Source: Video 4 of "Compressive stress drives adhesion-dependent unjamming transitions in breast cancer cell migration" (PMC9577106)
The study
The authors apply vertical compressive stress to confluent layers of breast epithelial cells, non-tumorigenic human MCF10A and metastatic mouse breast cancer 4T1, and examine collective migration, cell shape, cell–cell adhesion and traction on the substrate.

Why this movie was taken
It is one of four scratch-wound movies (MCF10A and 4T1, each control or compressed). Here a confluent 4T1 monolayer was scratched with a p-200 pipette tip, then compressed at 1,200 Pa by a weight on an agarose gel cushion touching the cells. Controls had the gel without the weight. Nuclei are labelled with Hoechst 33342 (grey/white in this single panel). Widefield-type fluorescence imaging on a plate reader, 4x objective, one frame every 30 min; the printed clock (h:min) runs from 00:00 to 15:00 over 31 frames. No scale bar.

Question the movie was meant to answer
How do the wound edges and the cell layer behave over time when 4T1 cells are under compression?

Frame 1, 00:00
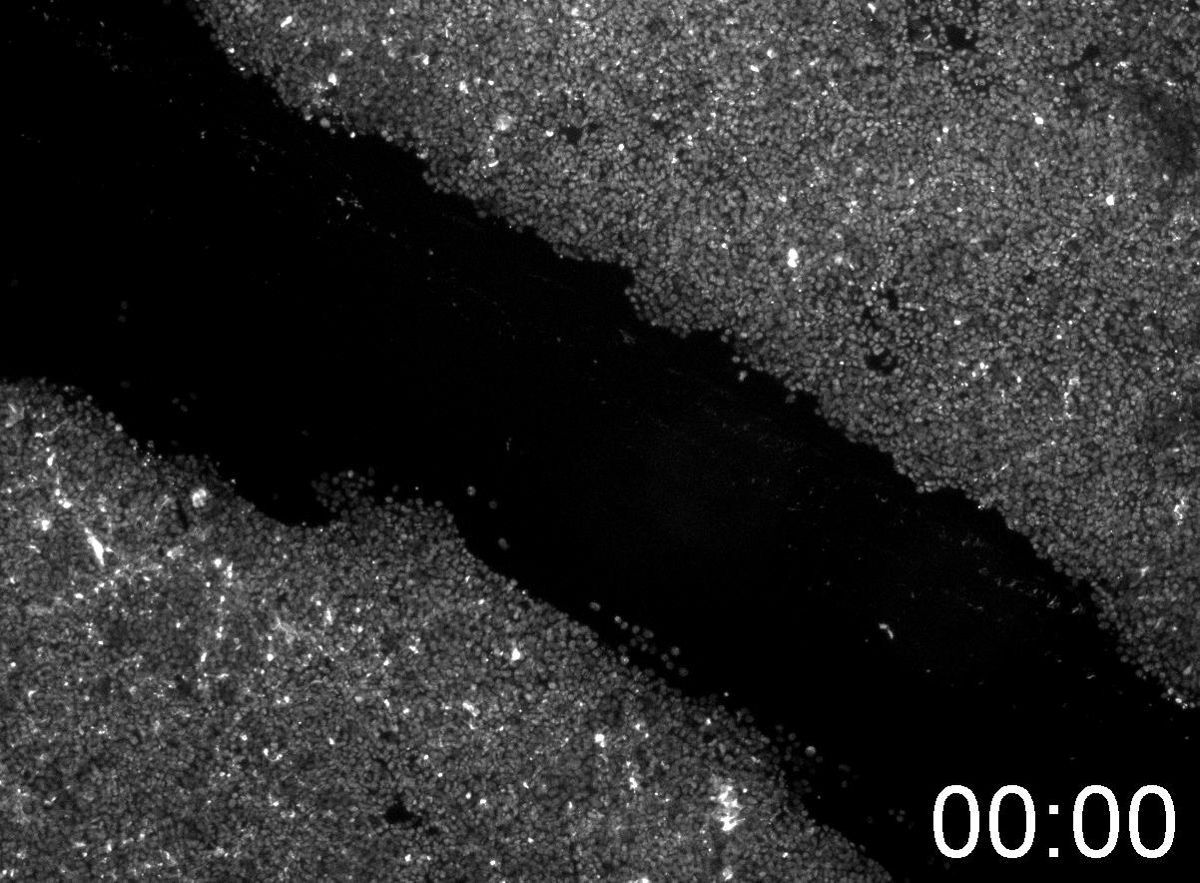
Two sheets of 4T1 cells, a metastatic mouse mammary carcinoma line, face each other across a strip that the pipette tip has just stripped of cells. In other work, 4T1 cells keep E-cadherin and can move as connected groups. Wounding such a sheet normally gives edge cells free space on one side, so they polarise, extend Rac- and actin-driven lamellipodia and pull on the substrate, while junctions carry that pull to followers. The experiment asks how 1,200 Pa from above alters this: compression could change adhesion, contractility and traction, and so speed or slow the advance or make cells leave the sheet.

Hoechst reports only nuclei, so lamellipodia, junctions and forces have to be inferred from where nuclei go. At this starting point the layers are crowded, with nuclei packed almost side by side right up to the margins and only a few small gaps inside. The margins are ragged on a coarse scale, with a notch and a looser cluster on the lower sheet, which probably reflects tearing by the tip rather than migration. The wound is nearly cell-free, apart from a few scattered nuclei, probably left or dislodged by the scratch. Very bright clumps and streaks within the sheets are probably condensed dead nuclei, piled cells or DNA-rich debris.

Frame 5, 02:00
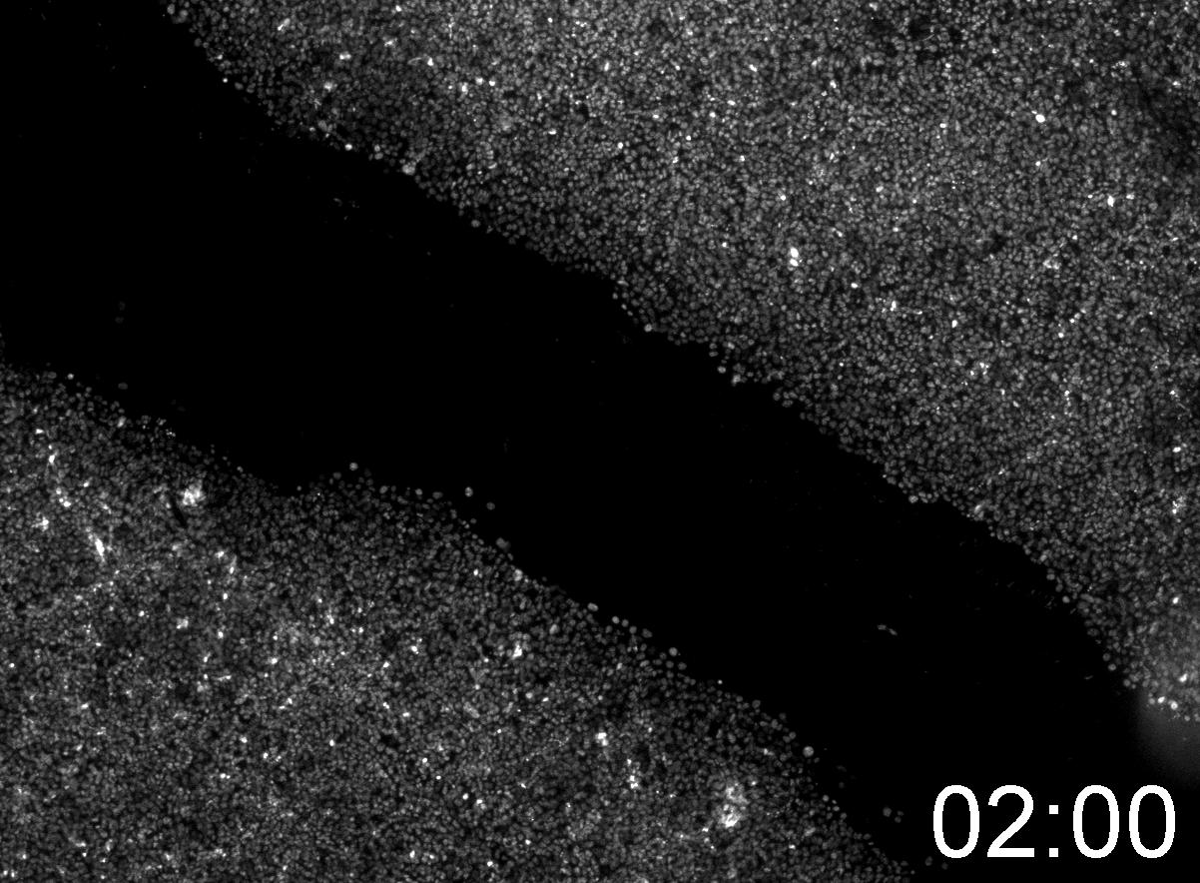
Both 4T1 sheets have begun to spread into the wound, but each has gained only one or two cell rows and the strip is still wide open. Most of this gain comes in the first 30 min, after which both fronts only creep. The notch in the lower sheet loses about a third of its depth by 00:30 and about half by 02:00, and most of the small interior gaps close within the first frames. The upper margin loses its finer jaggedness, and several loose nuclei beside the lower sheet now lie against its front. A quick step followed by a lull probably reflects crowded cells flattening, relaxing and protruding into free space, perhaps helped by the load, rather than directed migration, which usually takes longer to build up.

The nuclei near the margins now sit farther apart, which fits cells spreading there. Nuclei and bright clumps deeper in the sheets hardly move, so the interior is not yet being drawn forward as a body. The fronts remain continuous, with no stream of cells breaking away, as expected if junctions still hold. The overall dimming of Hoechst may be bleaching or focus.

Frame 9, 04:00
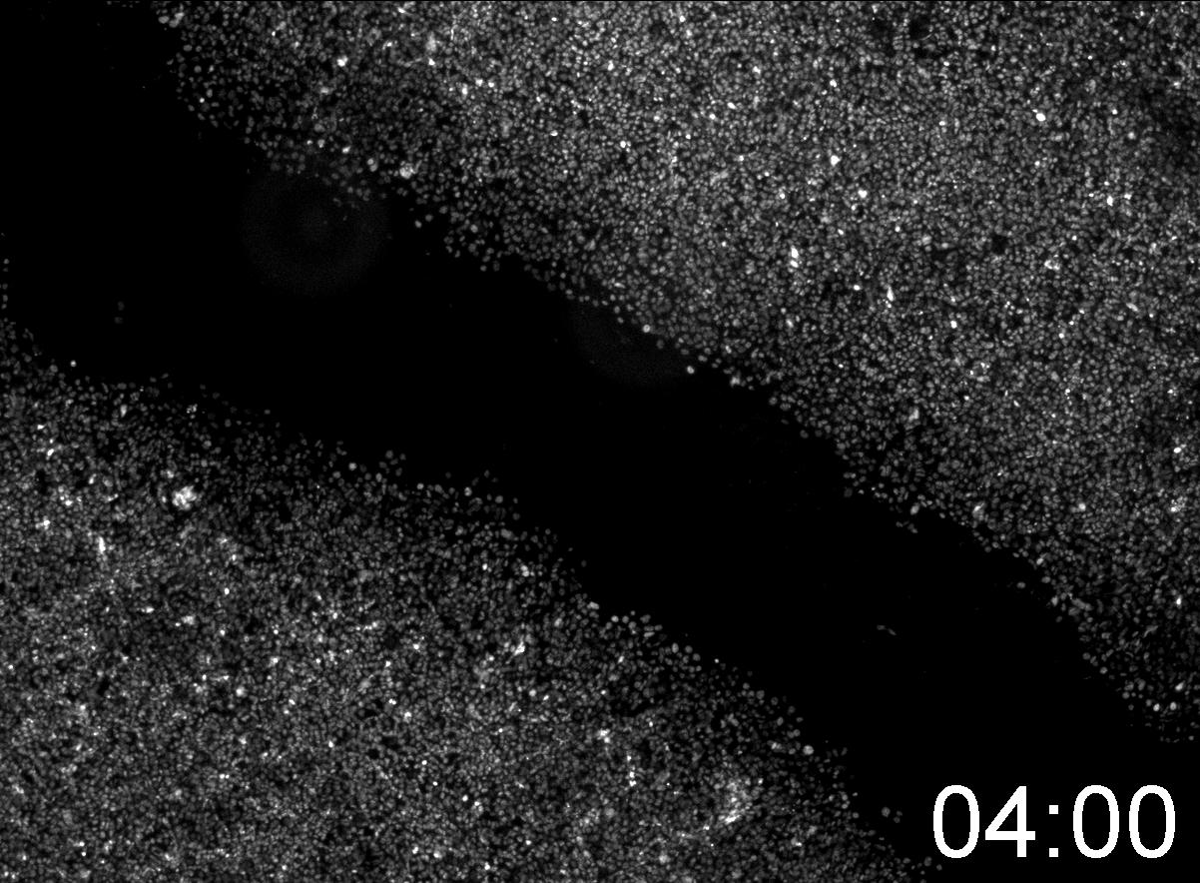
The 4T1 sheets are moving from early spreading to active migration. Both fronts advance by a few more cell rows, most in the upstream half (the end farthest from the clock), and the advance speeds up sharply after 03:00. The notch left in the lower sheet is now filled. The wound is narrower but open throughout.

Nuclei have thinned out in a band many rows deep behind each margin, with dark spaces between them, so cells there are spreading and moving outward faster than followers refill the space. The deepest cells in view have barely started to move, so the pull is probably spreading backward from the edges. In other epithelial sheets, each row becomes polarised and moves only after the row ahead has pulled on it (PMC5990758). Nuclei at the fronts are no more elongated than those deep in the sheets, so any stretching of the cell bodies does not show in nuclear shape at this resolution.

The upper front is becoming looser and more uneven. Faint specks just ahead of it have lain in the wound since the scratch, so they are probably debris about to be overrun rather than cells leaving the sheet. Several bright, rounded nuclei at the margins stay put while neighbours pass them, and are probably dead or stuck cells.

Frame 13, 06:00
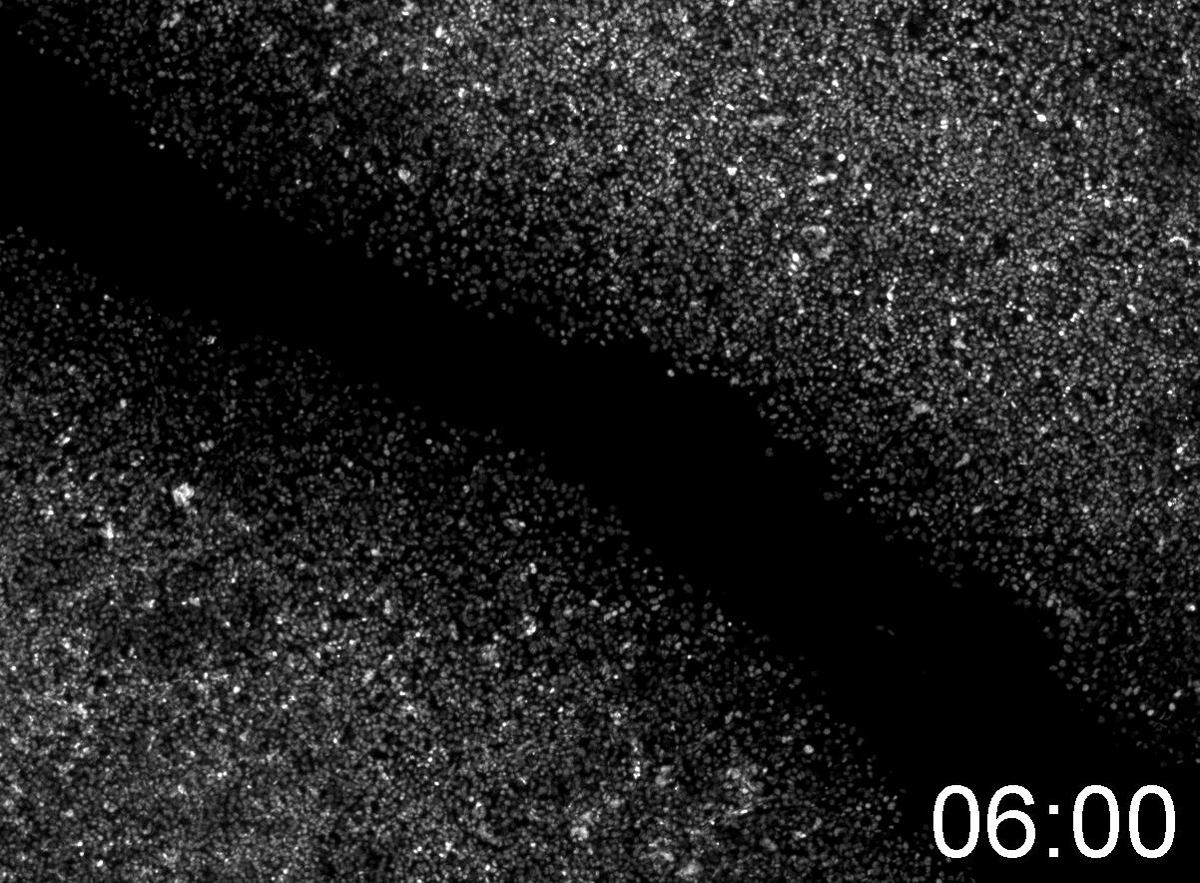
The two 4T1 sheets are speeding up, now as migration fed from deeper rows: the gap narrows more than one and a half times as fast as in the previous two hours. The wound roughly halves in width along its upstream half but narrows much less toward the other end, where the middle of the upper front has barely moved. Along most of the wound the lower front covers more ground than the upper one. That unevenness probably reflects local differences in traction, crowding or scratch damage, and possibly uneven load; nuclei alone cannot separate these.

The thinned band deepens, especially in the lower sheet, where spaced nuclei now surround a fixed bright clump that lies farther behind the front. Cells are therefore passing an immobile object. Forward motion has also spread backward: in the lower sheet, cells some 30 rows behind the front, nearly still at 04:00, now drift toward the wound, whereas equally deep cells of the upper sheet hardly move. The interior is being recruited row by row, probably by pull from the cells ahead. Proliferation may contribute, but such thinning means it is not keeping pace with spreading.

The debris that lay ahead of the upper front at 04:00 has been overrun by the sheet. No stream of cells has broken into the wound, so movement still looks collective.

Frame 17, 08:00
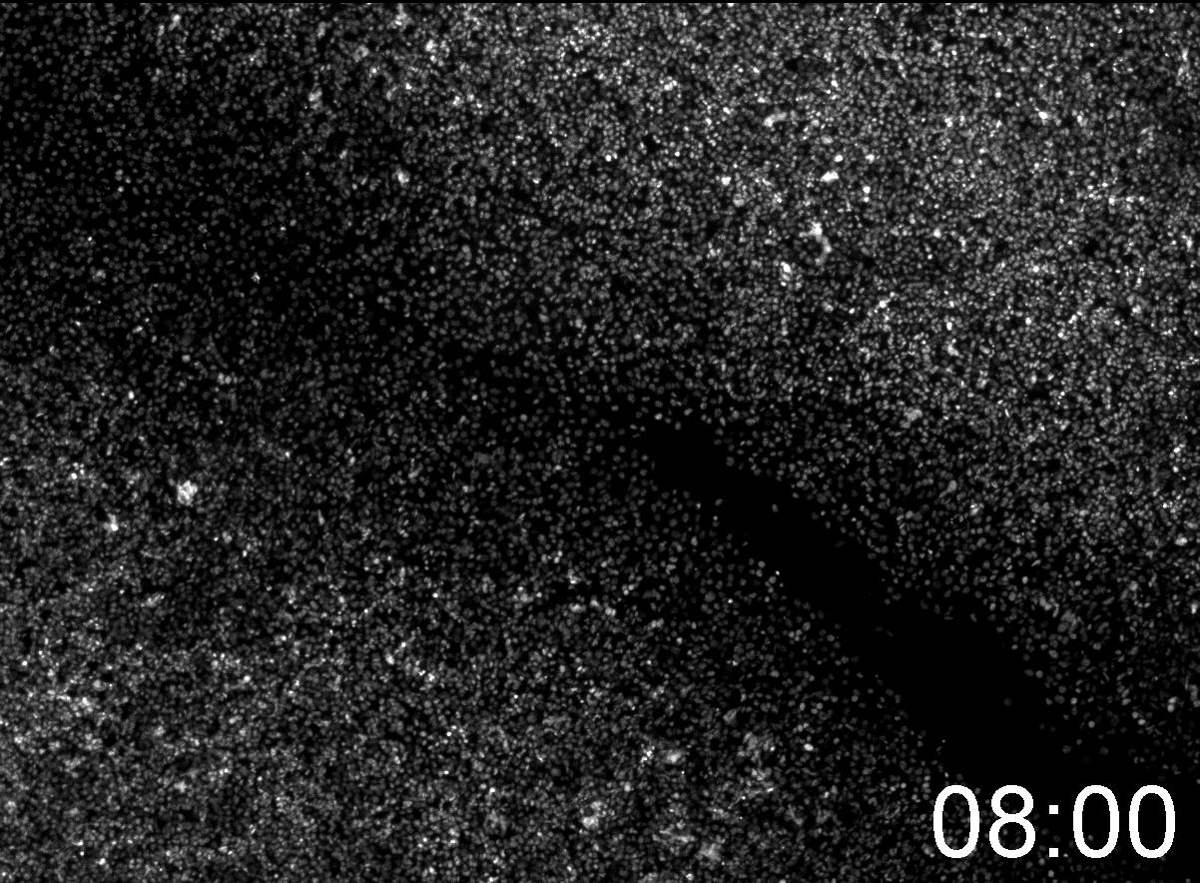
The two 4T1 sheets have met and now form one continuous layer along the upstream half of the wound, so 1,200 Pa has not stopped them closing a gap. First contact comes near mid-wound by 07:30, after the strip thins to a sliver at 07:00, and by 08:00 the join reaches the upstream end. A bright nucleus carried near the lower front travels steadily until 07:30 and then appears to slow. That fits contact inhibition of locomotion, in which meeting edges withdraw their protrusions and, in other epithelia, build junctions, but Hoechst cannot show either.

Nuclei along the join stay sparse, with no pile-up or visible seam, so spread cells fill the space before density recovers.

Downstream, a tapering slit remains. The lagging middle of the upper front advances only after about 07:00, while the lower sheet covers more of the distance there. Whether compression speeds closure needs the control.

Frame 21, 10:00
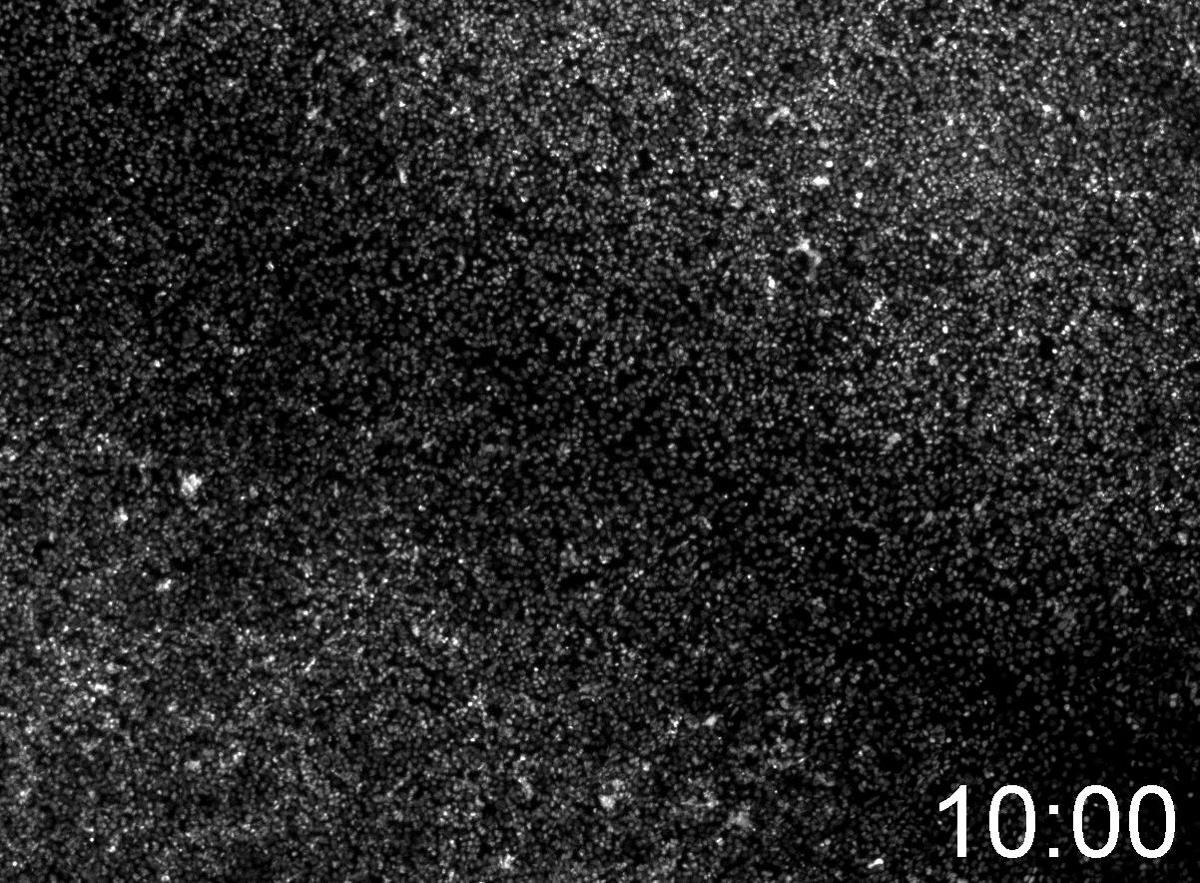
The two 4T1 sheets finish closing the visible wound by zippering: contact spreads downstream from the earlier join, shrinking the slit to a short remnant at 09:30, and by 10:00 no open strip can be traced, though the clock hides the far end. The slit probably closes in this order because its upstream part was already narrower, and both fronts keep moving until they meet.

Contact does not affect the two sheets alike. Deep in the lower sheet, nuclei stream toward the join at about one cell spacing every 30 min, the fastest bulk flow so far. The upper sheet flows the opposite way at roughly half that speed at 08:00, but slows to about a fifth of it by 10:00. The deep layers are therefore carried along, probably by pull through junctions, pressure from crowded cells, or both. Contact inhibition may have halted the upper sheet while the lower one, already recruited to a greater depth, keeps pushing; nuclei cannot show which.

The clump called fixed earlier moves only slightly, far less than the nuclei around it, so clumps are poor tracers of the cells.

At the older join nuclei are now more evenly packed, while the newest join stays sparse. Inward movement probably does most of this refilling; division may add to it, but cannot be scored here.

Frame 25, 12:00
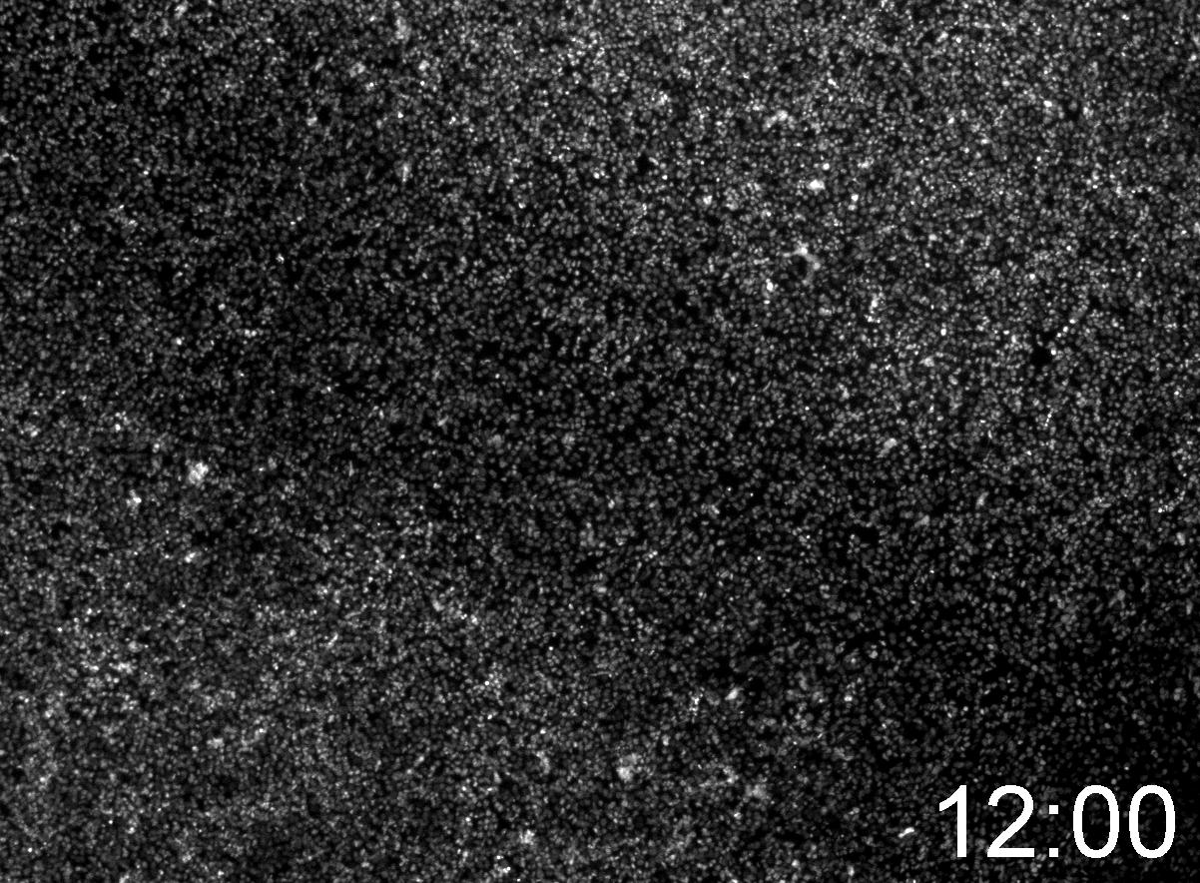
With no free edge left, the 4T1 layer has switched from closing the wound to refilling it. Nuclei in the former wound become more numerous and even, including the sparse downstream end, though the band remains thinner than the deep layers.

The flow stays lopsided but is already braking. Cells deep in the lower sheet still move toward the join, at a little over half their 10:00 speed by 12:00, whereas those in the upper sheet barely move, so stage drift cannot explain the difference. Lower-sheet cells nearer the join move less than deeper ones. Faster cells arriving behind slower ones compact the layer, which is how the thin band regains density. Bright clumps show the same gradient, although some lag because they are anchored.

The drive is probably pressure from the crowded rear plus persistent polarity and junctional pull, while contact restrains cells at the join. Slowing this soon after closure fits a drive that fades once free space is gone. Division may add nuclei. A few small gaps persist or open within the sheets, possibly from local tension or cell loss, but the layer stays continuous.

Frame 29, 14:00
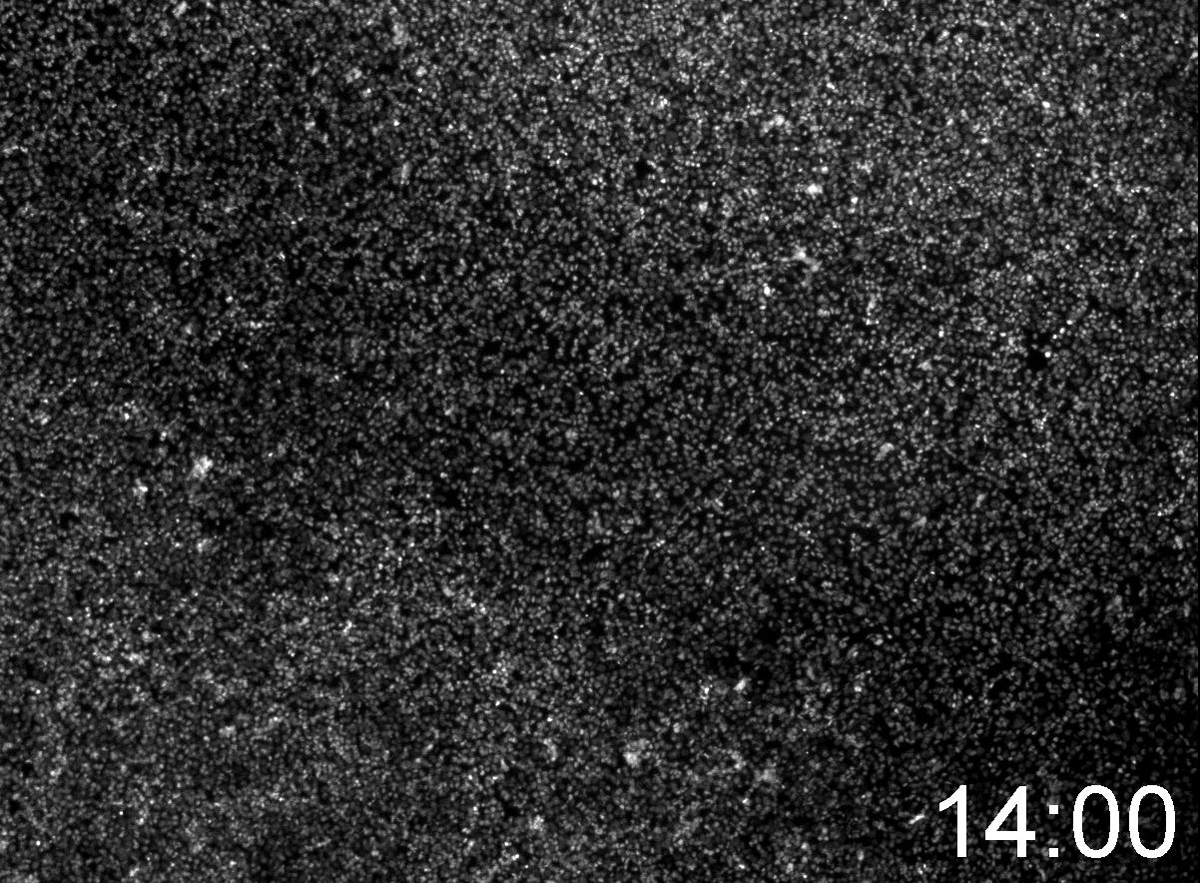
The closed 4T1 layer is still refilling the former wound, but its movement keeps winding down. Nuclei in the band become more numerous and closely spaced, so the contrast with the deep sheets keeps fading, although the downstream end remains thinnest.

The flow is losing its lopsidedness. Cells throughout the lower sheet keep heading for the join, but the slowing that followed closure continues, and by 14:00 they move at less than half their 12:00 speed. Those in the upper sheet creep toward it about as slowly as before, so the two sides are now nearly matched. This fits a density gradient that is levelling out, leaving less pressure to drive flow, with contact restraint probably spreading as cells crowd. Hoechst cannot separate these causes, and division could also be adding nuclei.

A small gap near the downstream join largely fills, whereas others persist in the lower sheet just ahead of a bright clump and in the upper sheet. Local pulling or cell loss could explain them. Neighbouring cells still surround each gap, so the layer has not broken up under compression.

